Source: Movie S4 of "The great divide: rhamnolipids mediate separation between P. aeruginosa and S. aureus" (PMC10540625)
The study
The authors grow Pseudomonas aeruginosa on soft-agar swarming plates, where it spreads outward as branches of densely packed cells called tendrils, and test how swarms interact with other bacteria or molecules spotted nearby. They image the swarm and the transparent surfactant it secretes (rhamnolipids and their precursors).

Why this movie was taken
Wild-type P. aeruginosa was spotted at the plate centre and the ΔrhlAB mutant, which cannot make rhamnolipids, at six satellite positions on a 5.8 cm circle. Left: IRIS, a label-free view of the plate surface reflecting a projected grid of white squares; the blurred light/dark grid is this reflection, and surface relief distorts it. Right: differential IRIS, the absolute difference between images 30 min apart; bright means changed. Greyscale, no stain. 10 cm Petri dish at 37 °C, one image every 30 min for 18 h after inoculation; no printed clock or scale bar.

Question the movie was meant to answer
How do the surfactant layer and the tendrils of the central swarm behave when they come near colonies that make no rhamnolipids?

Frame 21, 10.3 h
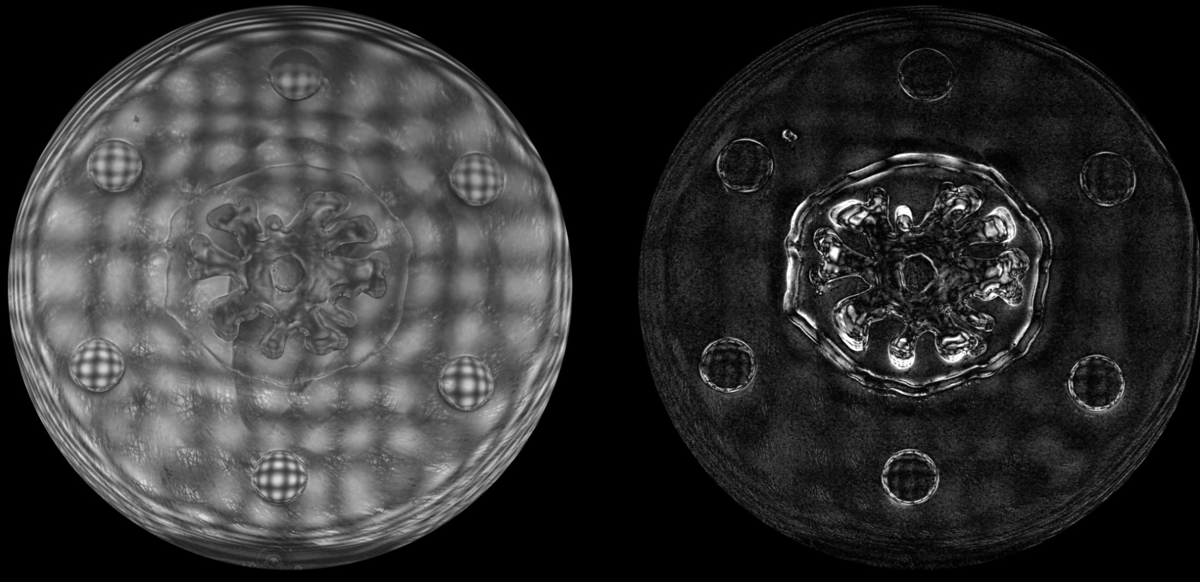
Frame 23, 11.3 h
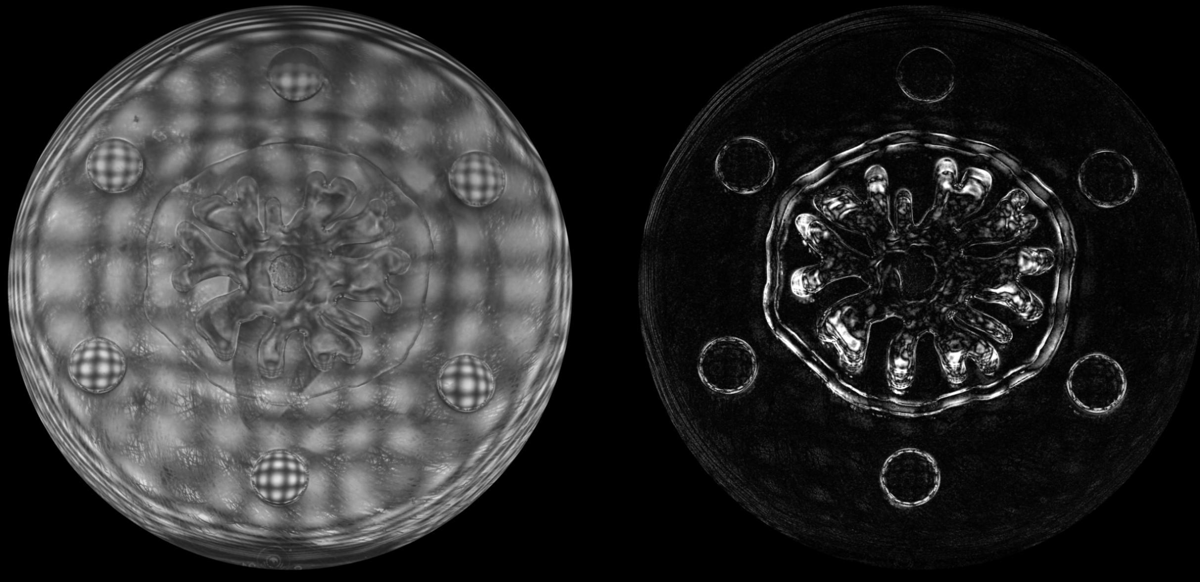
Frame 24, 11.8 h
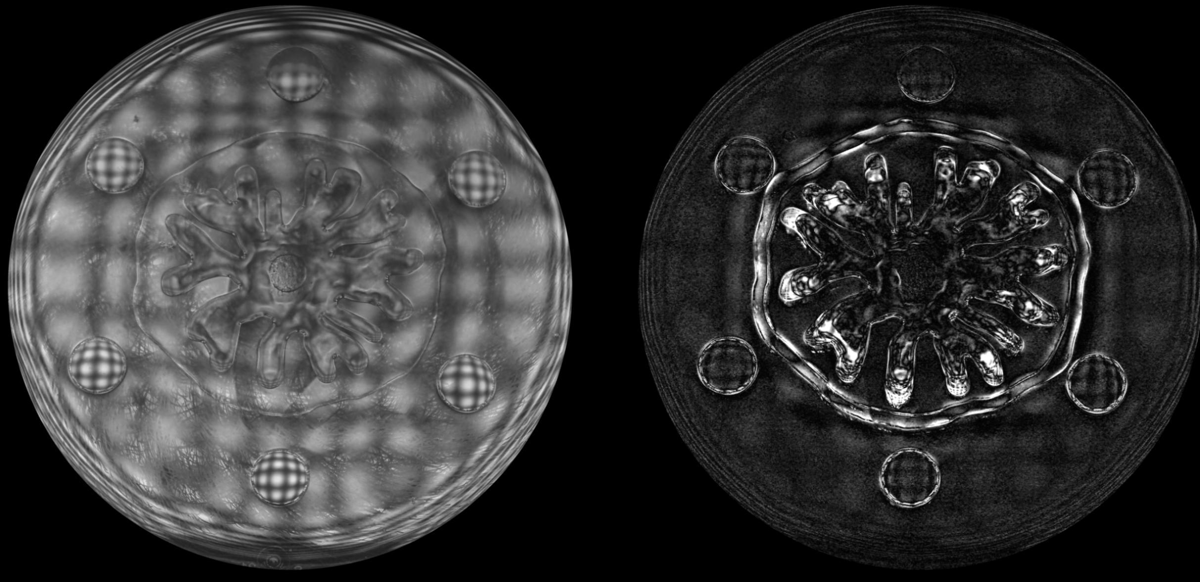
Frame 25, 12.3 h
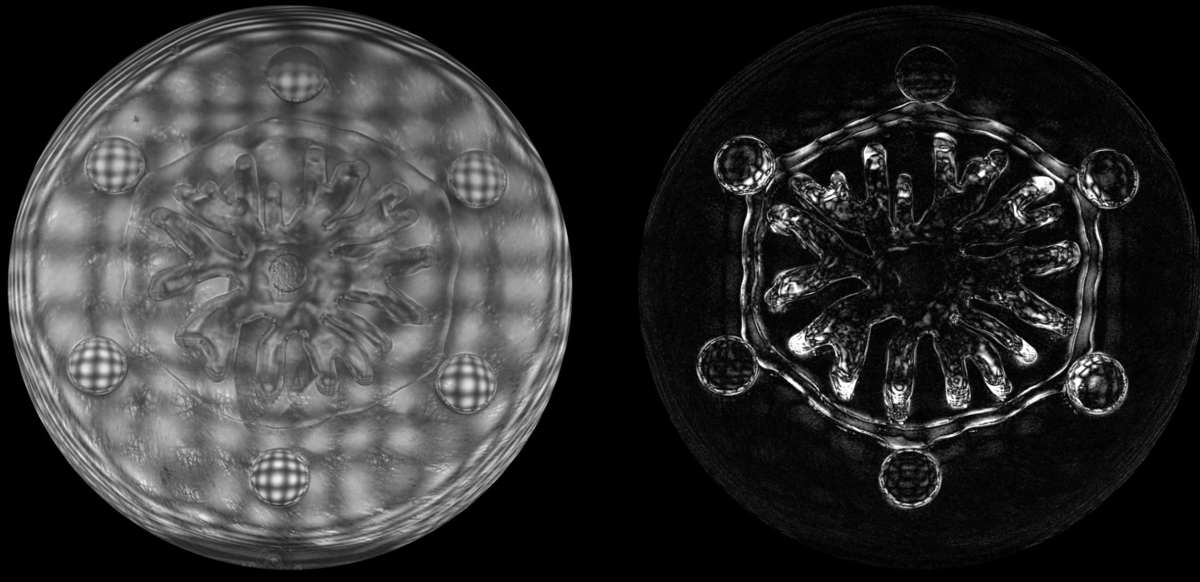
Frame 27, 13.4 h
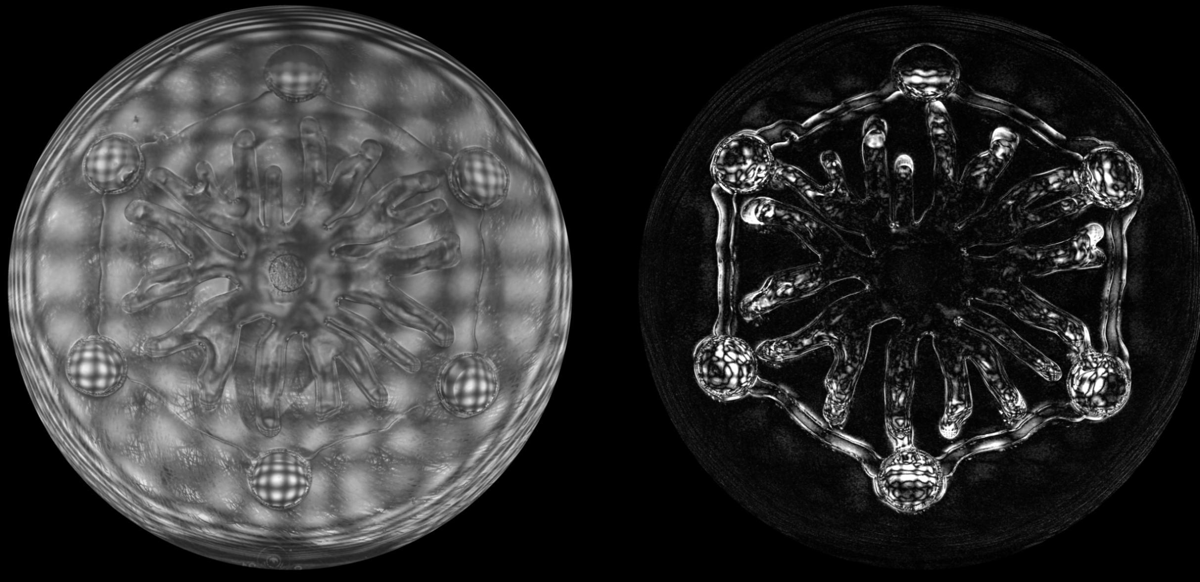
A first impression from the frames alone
The surfactant film speeds up toward surfactant-free mutants before touching them, and its front becomes a hexagon with corners at the mutants. Seen: from about 11.8 h the front gains more ground facing the right-hand, upper-left and top mutants than between satellites. It then draws points to the top and bottom colonies, giving six corners at six mutants. The extra advance opens while bare agar still separates film and dome, so contact wetting alone does not explain it. Inference: each mutant may condition the agar around it, through osmotic water, secreted products or a thin wetting foot, or a surface-tension gradient may pull film toward clean fluid. If so, a non-producer shapes its neighbour's surfactant layer from a few millimetres away. Caution: some corners of the front existed earlier, and the range is only a few front steps at 30 min sampling.

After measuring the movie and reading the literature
Swarm fluid lunges toward mutants just before contact
On one plate, the fluid film around a bacterial swarm took a longer step at all six colonies that cannot make surfactant as it closed the last few millimetres, turning its edge into a hexagon; the source paper already reports the attraction and the hexagon, and the cause is untested.

What could not be tested comes first. No other movie contains the untreated mutant, so everything rests on six sites of one plate, filmed every 30 min, with no killed or non-motile mutant and no medium drop. A search for a visible wet zone around the mutants before the film arrived did not find one.

A Pseudomonas swarm is preceded by a clear film of its own surfactant. Here the film meets six colonies of a mutant that makes none, and its rounded edge becomes a hexagon with a corner at each. The right panel leads the left by one frame, so I timed the edge on the left.

The film takes a longer step at 6 of 6 mutants, and only when it starts within about 4 mm. Three mutants enter that range first and draw steps of 16-19.5 px while their flanks move 12-13. The other three, then farther off, show no clear gain; half an hour later they are in range and draw 19-21.5 px against 13-14. The six excesses, 3.4 to 7.5 px, all exceed all 21 steps that began farther away, which reach 3.0 px; the weakest is close to noise and the cut was chosen afterwards. Whether this precedes contact is less certain. At 2 of 6 the front is ahead with agar still visible, at one it is touching or nearly so, and at three contact falls between frames, although normal speed could not have closed the gap. The first reader was right about the hexagon but wrong that the top mutant gains early, and broad lobes existed before.

In 4 of 4 other reflection movies viewed, the film dents or stays flat on approach. The same tracker finds slowing at antibiotic-treated colonies, and no lead facing one solvent-only spot until contact, when the film encircles it.

A short easily wetted zone around each dome remains my leading explanation, at under even odds. Contact through an unseen film, or a pull toward cleaner fluid, remain open. None of these causes is shown.

The source paper states that the surfactant "was attracted to" this mutant and formed a hexagon, citing this movie and Figure 5B. Figure 1 adds that tendrils are not repelled by it. The finding is therefore published. What is left is a rough range and order of events on one plate, which I did not find in the source passages or in two reviews from related work.

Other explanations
1. Contact wetting, including a precursor film too thin to see, about 25%. For: contact falls inside the sampling interval at 3 of 6 sites and is touching or nearly so at a fourth; a DMSO drop is encircled once touched. Against: at 3 of 6 sites a gap of 21-26 px was closed while flanks moved 13-14 px with the dome edge nearly still, and at 2 of 6 the front is ahead with agar visible.
2. Surface-tension (Marangoni) pull toward fluid without surfactant, about 22%. For: the mutant makes none. Against: needs a continuous liquid link, which is not seen; not separable here.
3. Pre-existing lobes or plate geometry as the whole cause, about 5%. For: lobes from L20; some corners fall near satellites. Against: older lobes are mainly two-fold; the longer step comes at two different times, sorted by gap.
4. Tracking artefact, about 3%. Against: visible in the raw panel; the same tracker finds slowing at tobramycin-treated colonies (2-8.5 px against flanks of 13-15 at 5 of 6 in L23-24; the sixth, 14.5, slows to 3.0 in the next step).

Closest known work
Nearest is the source, PMC10540625 (opened): same movie, same attraction, same hexagon. Left as new: the speed-against-gap measurement and the order of events on this one plate.
PMC10327653 (passages opened): IRIS tracking of surfactant and fluid models; no passage found on film attraction to a colony.
PMC10540860 (passages opened): Marangoni and osmotic models; rhamnolipids above 2.5 mM attract tendrils, not the film.
PMC9429929 (abstract only): Pseudomonas rhamnolipids let Burkholderia spread; no film attraction mentioned.
PMC6491038, PMC4613199 (abstract openings only): fluid uptake and film flow in swarms.

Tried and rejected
First tracker slipped at upper left (-0.5 then 28.5 px); replaced, overlay checked.
Right-panel frame numbers as times: rejected, they lead by 30 min.
Wet halo seen as surface change before arrival: not found, inconclusive.
Rotation of single steps: descriptive only, no p-value.
Tobramycin tracking after L24-25: paths unreliable in the dents.
Not possible with these movies: another ΔrhlAB plate, killed or non-motile mutant, medium drops, rotated satellites, 1-5 min sampling. Water appears only as stills.

